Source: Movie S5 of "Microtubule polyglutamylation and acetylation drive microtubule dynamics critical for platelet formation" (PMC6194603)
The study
The authors examine microtubule behaviour and tubulin modifications during platelet formation. As a cell model they use D723H cells, Chinese hamster ovary (CHO) cells expressing a partially activated mutant of the platelet fibrinogen receptor, integrin αIIbβ3 (β3 D723H). On fibrinogen these cells were already known to put out long proplatelet-like extensions with swellings at their tips.

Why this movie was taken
It is part of the basic description of the cell model, with no drug or knockdown. A D723H cell was transfected with GFP-EB3, which marks the growing plus ends of microtubules, and spread on fibrinogen for 16 h. The field shows a swelling of the cell. Single panel, greyscale; bright signal is GFP-EB3. High-speed widefield fluorescence, 5 planes per time point (such stacks are normally shown as deconvolved maximum projections in this paper), one time point per second for 1 min. The printed clock runs from 00:00:00 to 00:00:59. Scale bar 5 µm. The image occupies a small square in the centre of a black frame.

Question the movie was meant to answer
Do growing microtubule ends move in the swelling and the adjoining extension, and if so, where and in which directions?

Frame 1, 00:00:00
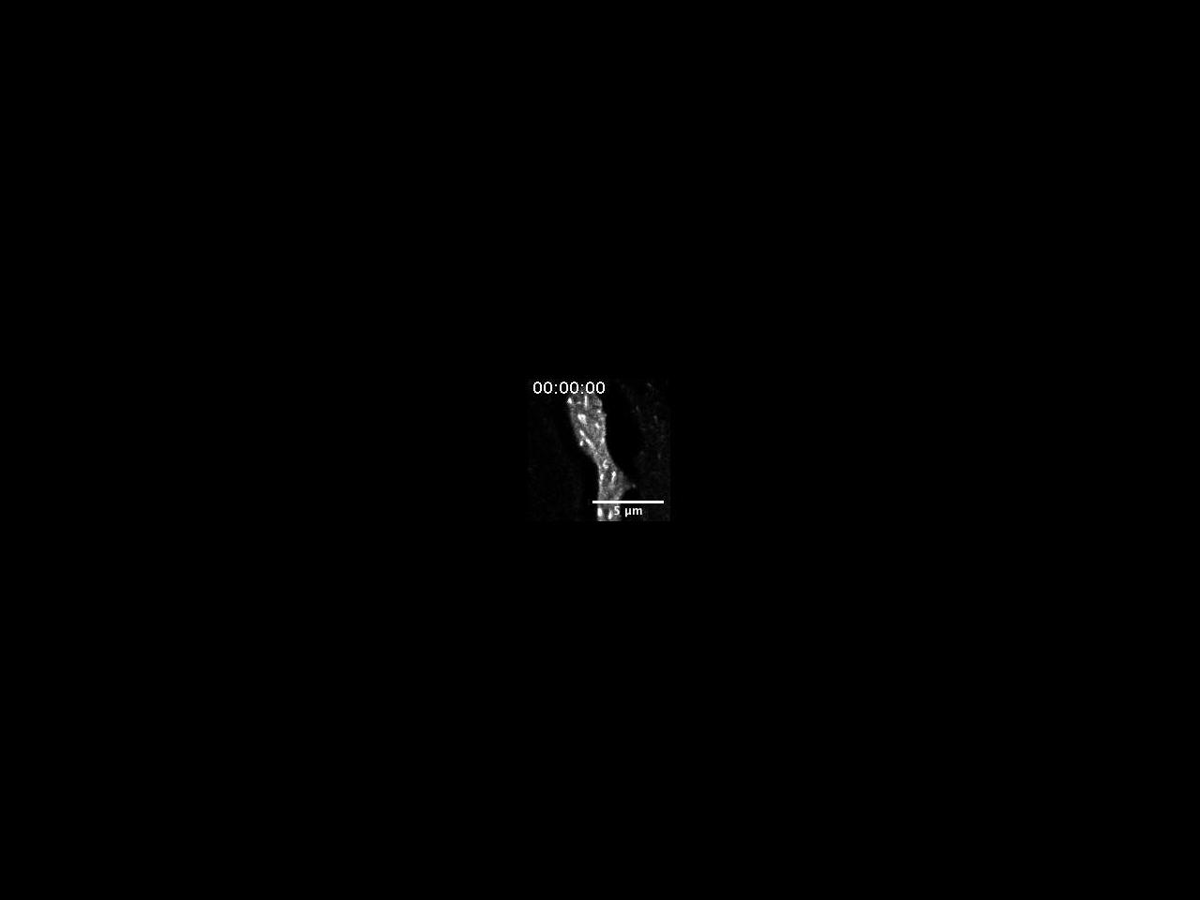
This is part of a proplatelet-like extension of a CHO cell, in which partially activated integrin αIIbβ3 grips fibrinogen and the cytoskeleton supports a long process with swellings. Microtubules run through such processes. In megakaryocyte proplatelets, sliding of overlapping microtubules drives elongation while assembly continues in shaft, swellings and tip (PMC6678703), and tips of D723H extensions contain a microtubule ring (PMC7589885). EB3 binds the GTP-tubulin-rich cap of a growing microtubule and comes off as the lattice matures, so each comet marks a plus end that is polymerising, while pausing or shrinking ends go dark. Following the comets will show where microtubules grow and which way their plus ends point.

After 16 h of spreading, the extension still holds many growing ends. A dozen or so comets lie in the swelling (about 2.4 µm wide), the roughly 1.3 µm neck and the adjoining shaft, over a haze of probably unbound GFP-EB3. Most comets in the neck and shaft lie lengthwise, as expected if the narrow process aligns its microtubules. Several hug the swelling's margins, and a hooked signal in the neck could be a bent microtubule or two overlapping ends. One shaft comet is brightest toward the swelling and tapers away from it, suggesting growth into the swelling, but direction needs the next frames. The printed clock covers the swelling's very tip, so turns there can be seen only in part. The small side spike contains no clear comet.

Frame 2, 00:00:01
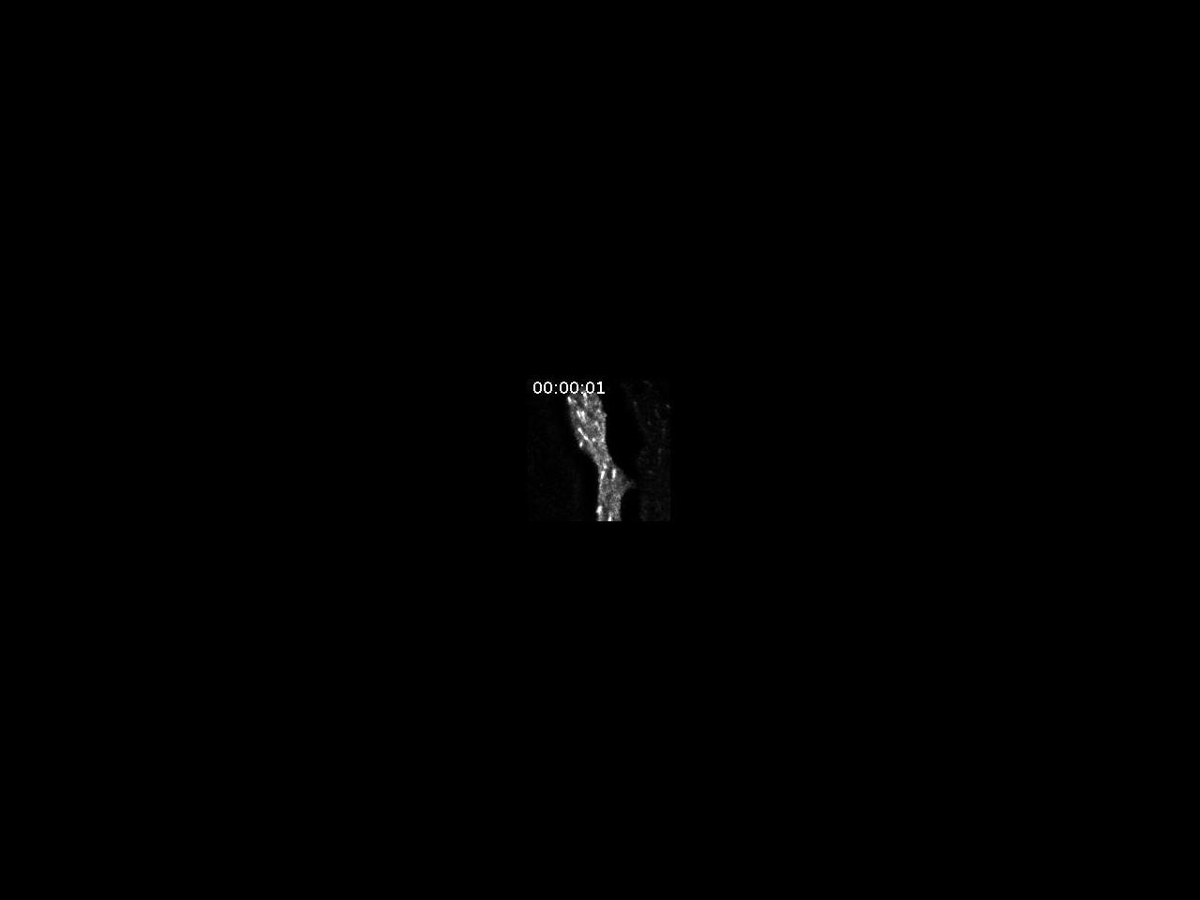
Microtubules are growing in the shaft and swelling, and this first step gives some of them a direction. Both comets just below the neck advance about 0.2 µm toward the swelling, which supports the earlier reading that the brighter end of the shaft comet was leading. In the swelling, the two comets in line on the oblique track and the lengthwise comet near the far end shift by a similar amount away from the neck. About 0.2 µm/s is ordinary for EB3-tracked growth in cultured cells, so polymerisation alone could explain it, though sliding of whole microtubules could contribute.

At least one comet, lower in the shaft, appears to move the opposite way, hinting at mixed polarity as in megakaryocyte proplatelets. The hooked neck signal has become one compact spot, more like overlapping or fading ends than a stable bend. One second is too short to show turning at the swelling's margin.

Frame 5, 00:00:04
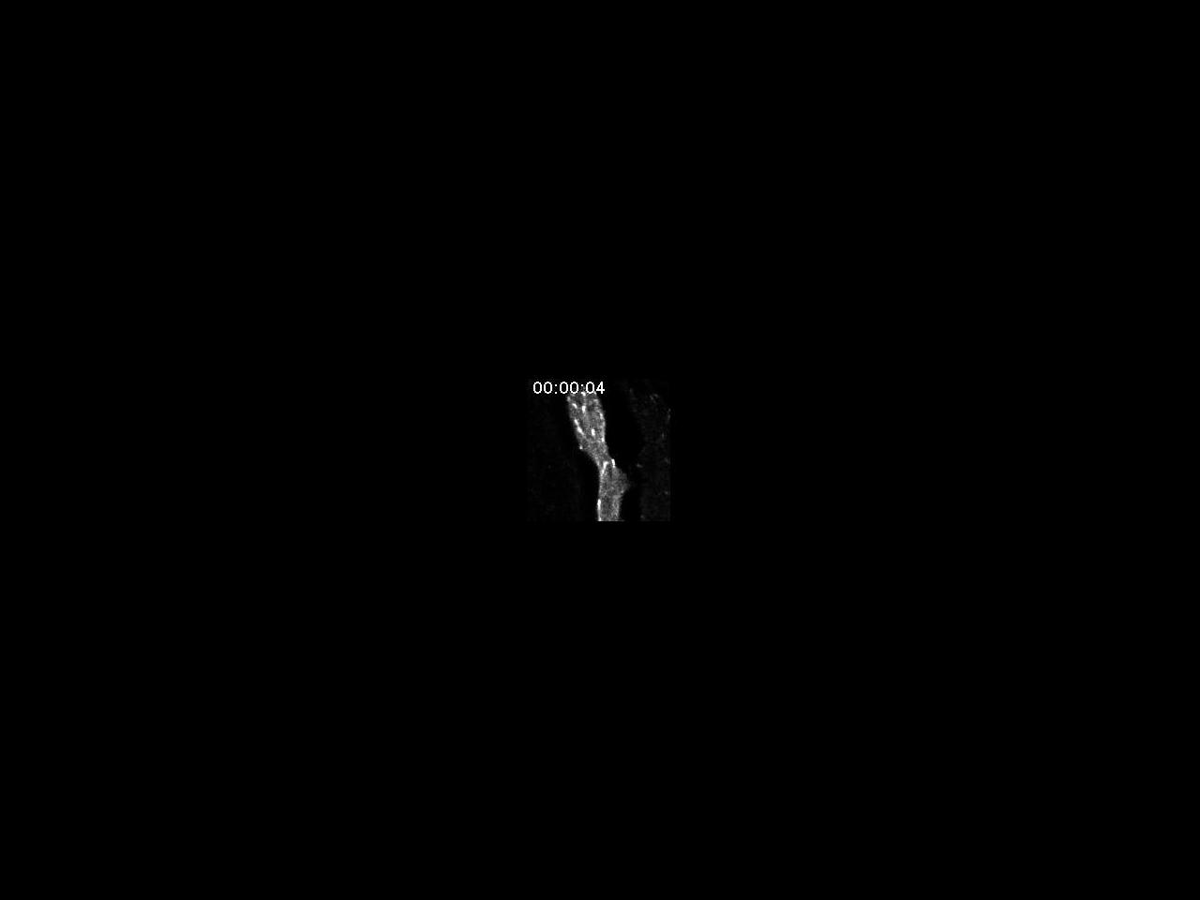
Most microtubules here are growing away from the shaft and on through the swelling, and they keep doing so steadily over these three seconds. The two comets below the neck each advance about 0.7 µm, roughly 0.25 µm/s, and now reach the neck's entrance, one along its edge. In the swelling, the rear comet on the oblique track reaches the spot its leader held three seconds ago. Both ends probably follow the same path, perhaps an existing bundle. The pair ahead of them also advances but separates, so neighbouring ends need not share a track. A faint spot mid-swelling becomes a moving, elongated comet, which could be renewed growth or an end coming into focus.

Opposing growth is rarer. The lower-shaft comet disappears at the field edge, consistent with growth away from the swelling. At the shoulder margin near the neck, another creeps only about 0.2 µm neckward and dims, possibly stalling against the cortex. No comet yet visibly turns around the margin, so a marginal coil remains unproven.

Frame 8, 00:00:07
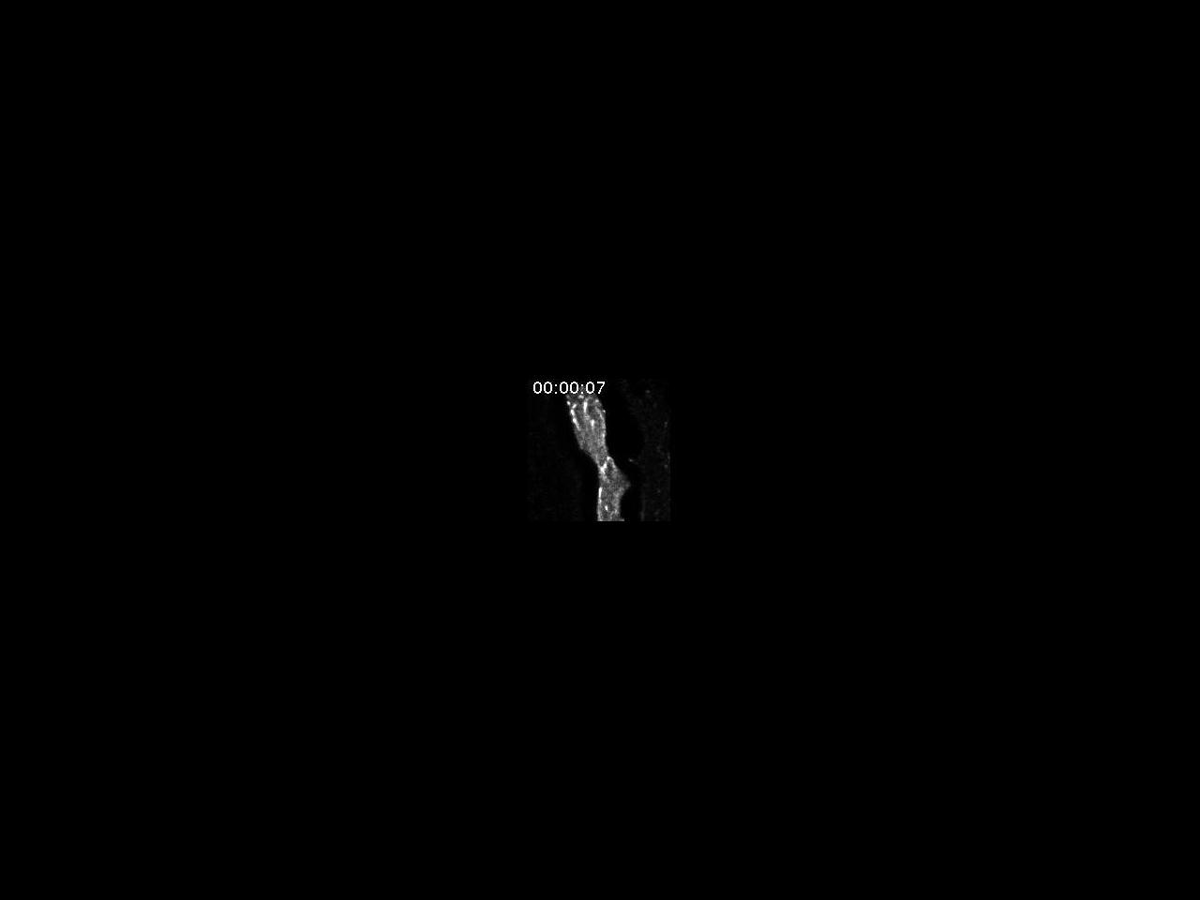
Growth toward and along the swelling continues, but not every plus end keeps pace. The comet on the shaft margin advances about 0.85 µm toward the neck in three seconds, nearly 0.3 µm/s. In the swelling, the mid-region comet and both ends on the oblique track gain about 0.7 µm. The rear end again reaches its leader's former position, strengthening the case for a shared path or bundle.

Near the far end, the central comet slows, and its neighbour at the side stops advancing and changes tilt, possibly because these ends meet the cortex or other microtubules. At the neck, the two comets slow and converge into an arch, perhaps as microtubules bend or cross in the narrow passage. A new comet appears in the lower shaft, direction unresolved.

The shoulder comet that crept neckward stops and fades, consistent with pausing, shrinkage or loss of focus. It covered only about 0.3 µm in all, so it remains slight evidence for opposing growth. On the facing margin, a separate comet starts to edge about 0.3 µm the other way, with the main stream.

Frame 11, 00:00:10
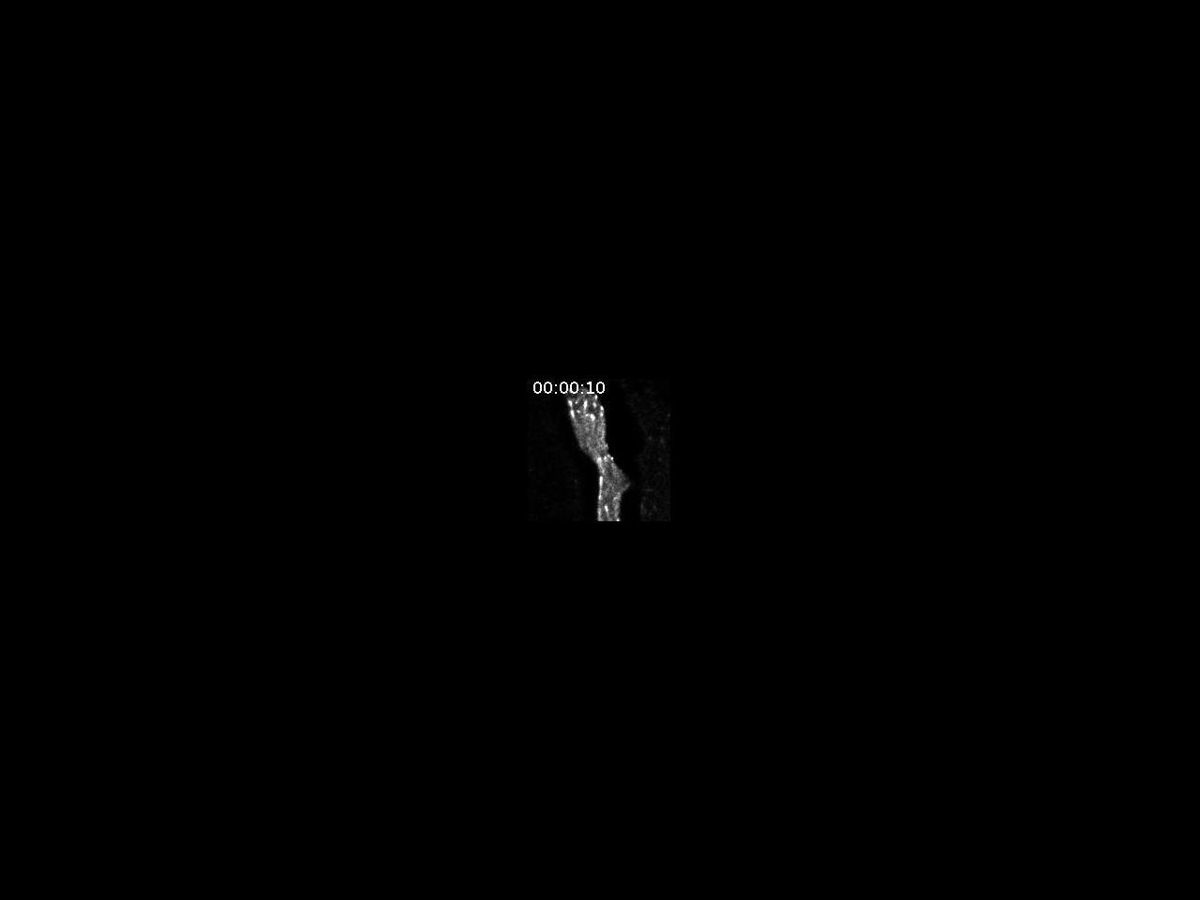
Growth toward and through the swelling persists, but the ends now separate into runners and laggards. The shaft-margin comet gains another 0.7 µm or so toward the neck. Along the swelling's oblique edge, the rear end advances about 0.6 µm to its leader's former place, a third repeat that favours a shared path.

In the interior, the mid-region comet covers only about 0.3 µm and loses its tail, becoming compact, while the central far-end comet barely moves. A shorter EB3 tail fits slower growth, because less fresh GTP-tubulin lattice is laid down before it matures. Crowding or contact with the cortex could be the cause. On the opposite margin, a comet creeps slowly forward.

At the neck, the arch breaks up: one comet advances along the edge while a cluster of spots stays at the other side. My earlier arch was therefore probably separate ends overlapping, not a bent microtubule. The lower-shaft comet lengthens without clear advance, so its direction is still open. No end visibly turns back.

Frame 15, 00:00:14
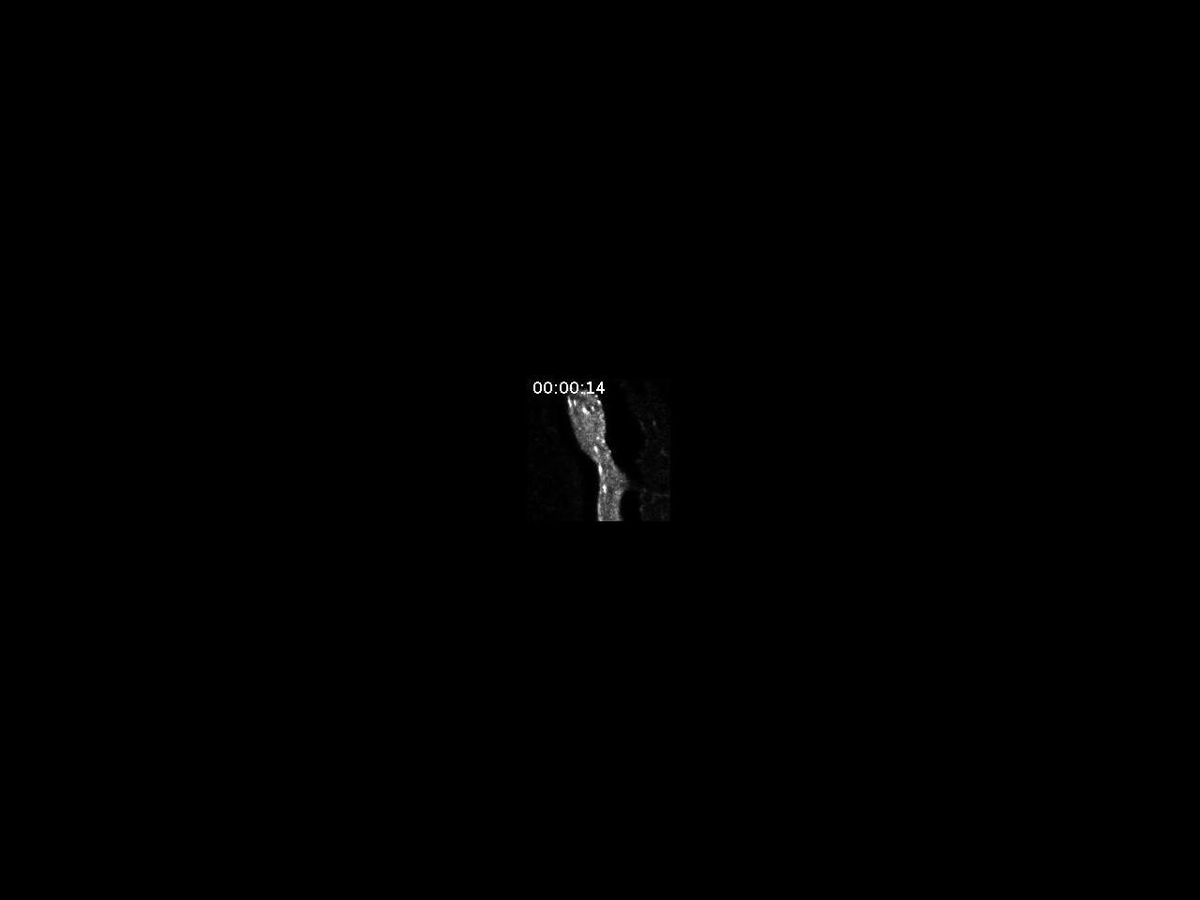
Growth still runs mostly from shaft into swelling, and the ends now begin to follow curved routes at the far end. The lower-shaft comet, whose direction was open, advances about 1.5 µm toward the neck in four seconds, nearly 0.4 µm/s and the fastest so far, outpacing the shaft-margin comet ahead (about 0.2 µm/s). One neck comet enters the swelling. On the oblique edge, the rear end again reaches its leader's old position.

Near the far end, the central comet tilts, arcs around a round dark patch and fades toward the opposite side, while the mid-region comet shifts sideways and forward along the patch's near edge. Together they briefly form a horseshoe. The patch may be an organelle excluding GFP-EB3, with microtubules bending around it; separate ends crossing could look similar. The opposite-margin comet also follows the edge as it curves inward. These are the first signs of turning, but no end is seen to come back from the tip, so a marginal coil remains unproven. A comet appearing at the shoulder barely moves.

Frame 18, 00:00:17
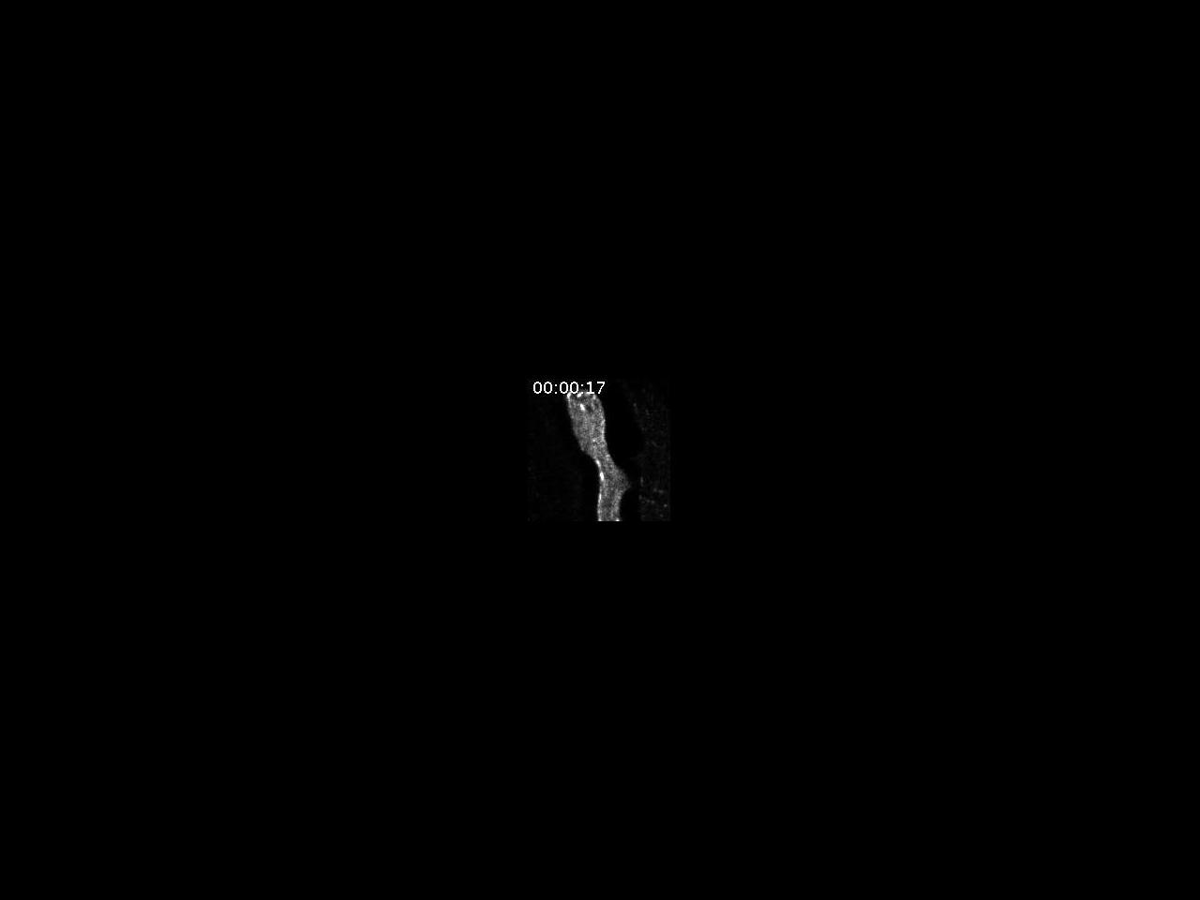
Plus ends keep arriving from the shaft, and at the far end one now seems to bend along the tip. A crosswise EB3 signal brightens on the tip's edge, shifts about 0.5 µm sideways in two seconds and tilts inward, as an end rounding the tip would. The clock print covers part of this edge and the signal was not followed from one margin to the other, so two ends lighting up in succession could look the same. Behind it, the opposite-margin comet follows the curving edge inward, so the cortex probably steers growth, and the oblique-edge comet reaches the far corner. A marginal coil is more plausible now but still unproven.

The fast shaft comet grows another 0.9 µm or so into the neck, closing on the neck-edge comet, which gains about 0.5 µm. A fainter comet follows along the shaft margin, so several ends use this side, perhaps along a bundle.

The comet that entered the swelling and the inner comet beside the oblique edge fade, consistent with pausing, catastrophe or defocus. The shoulder comet drifts sideways and slightly neckward while dimming, only weak evidence of opposing growth. Comets on both sides of the dark patch move onward before one fades, so my earlier arc and horseshoe were more likely separate ends passing it.

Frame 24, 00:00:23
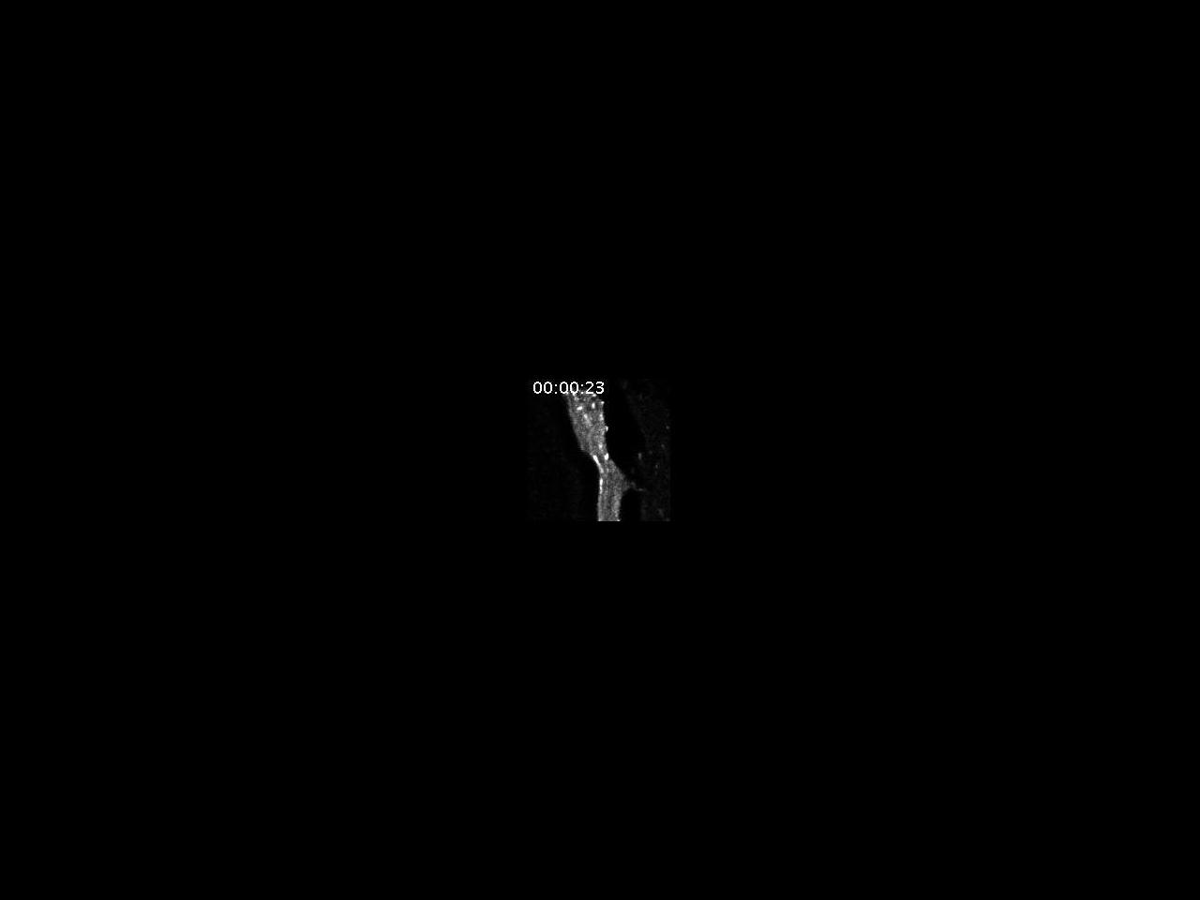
Microtubules now grow into the swelling along both sides of the neck. On the neck's opposite edge, an end enters the swelling at about 0.15 µm/s with a second following, so incoming growth is not confined to one bundle. On the first side, the fast comet merges with the one ahead into a bright streak whose tip gains only about 0.3 µm in six seconds. Several ends are probably crowding one narrow path there, with another still approaching from the shaft.

At the tip, the bending EB3 signal creeps about 0.2 µm further inward over two seconds, now pointing partly neckward, then fades or merges with the interior comet coming up beside the dark patch. That comet reaches the same place and fades too, so the possible turn cannot be followed further. A mid-swelling comet stalls and vanishes, then one appears about 0.65 µm ahead two seconds later; that is far for a stalled end, so it may be another.

In the last two seconds, more spots appear in the swelling and a thin thread extends from the side spike. Such simultaneous changes could be new growth or a focus shift. An EB3 spot in a small bump on the opposite margin hardly advances. Perhaps a microtubule end presses on the membrane there, but a small bleb is equally possible.

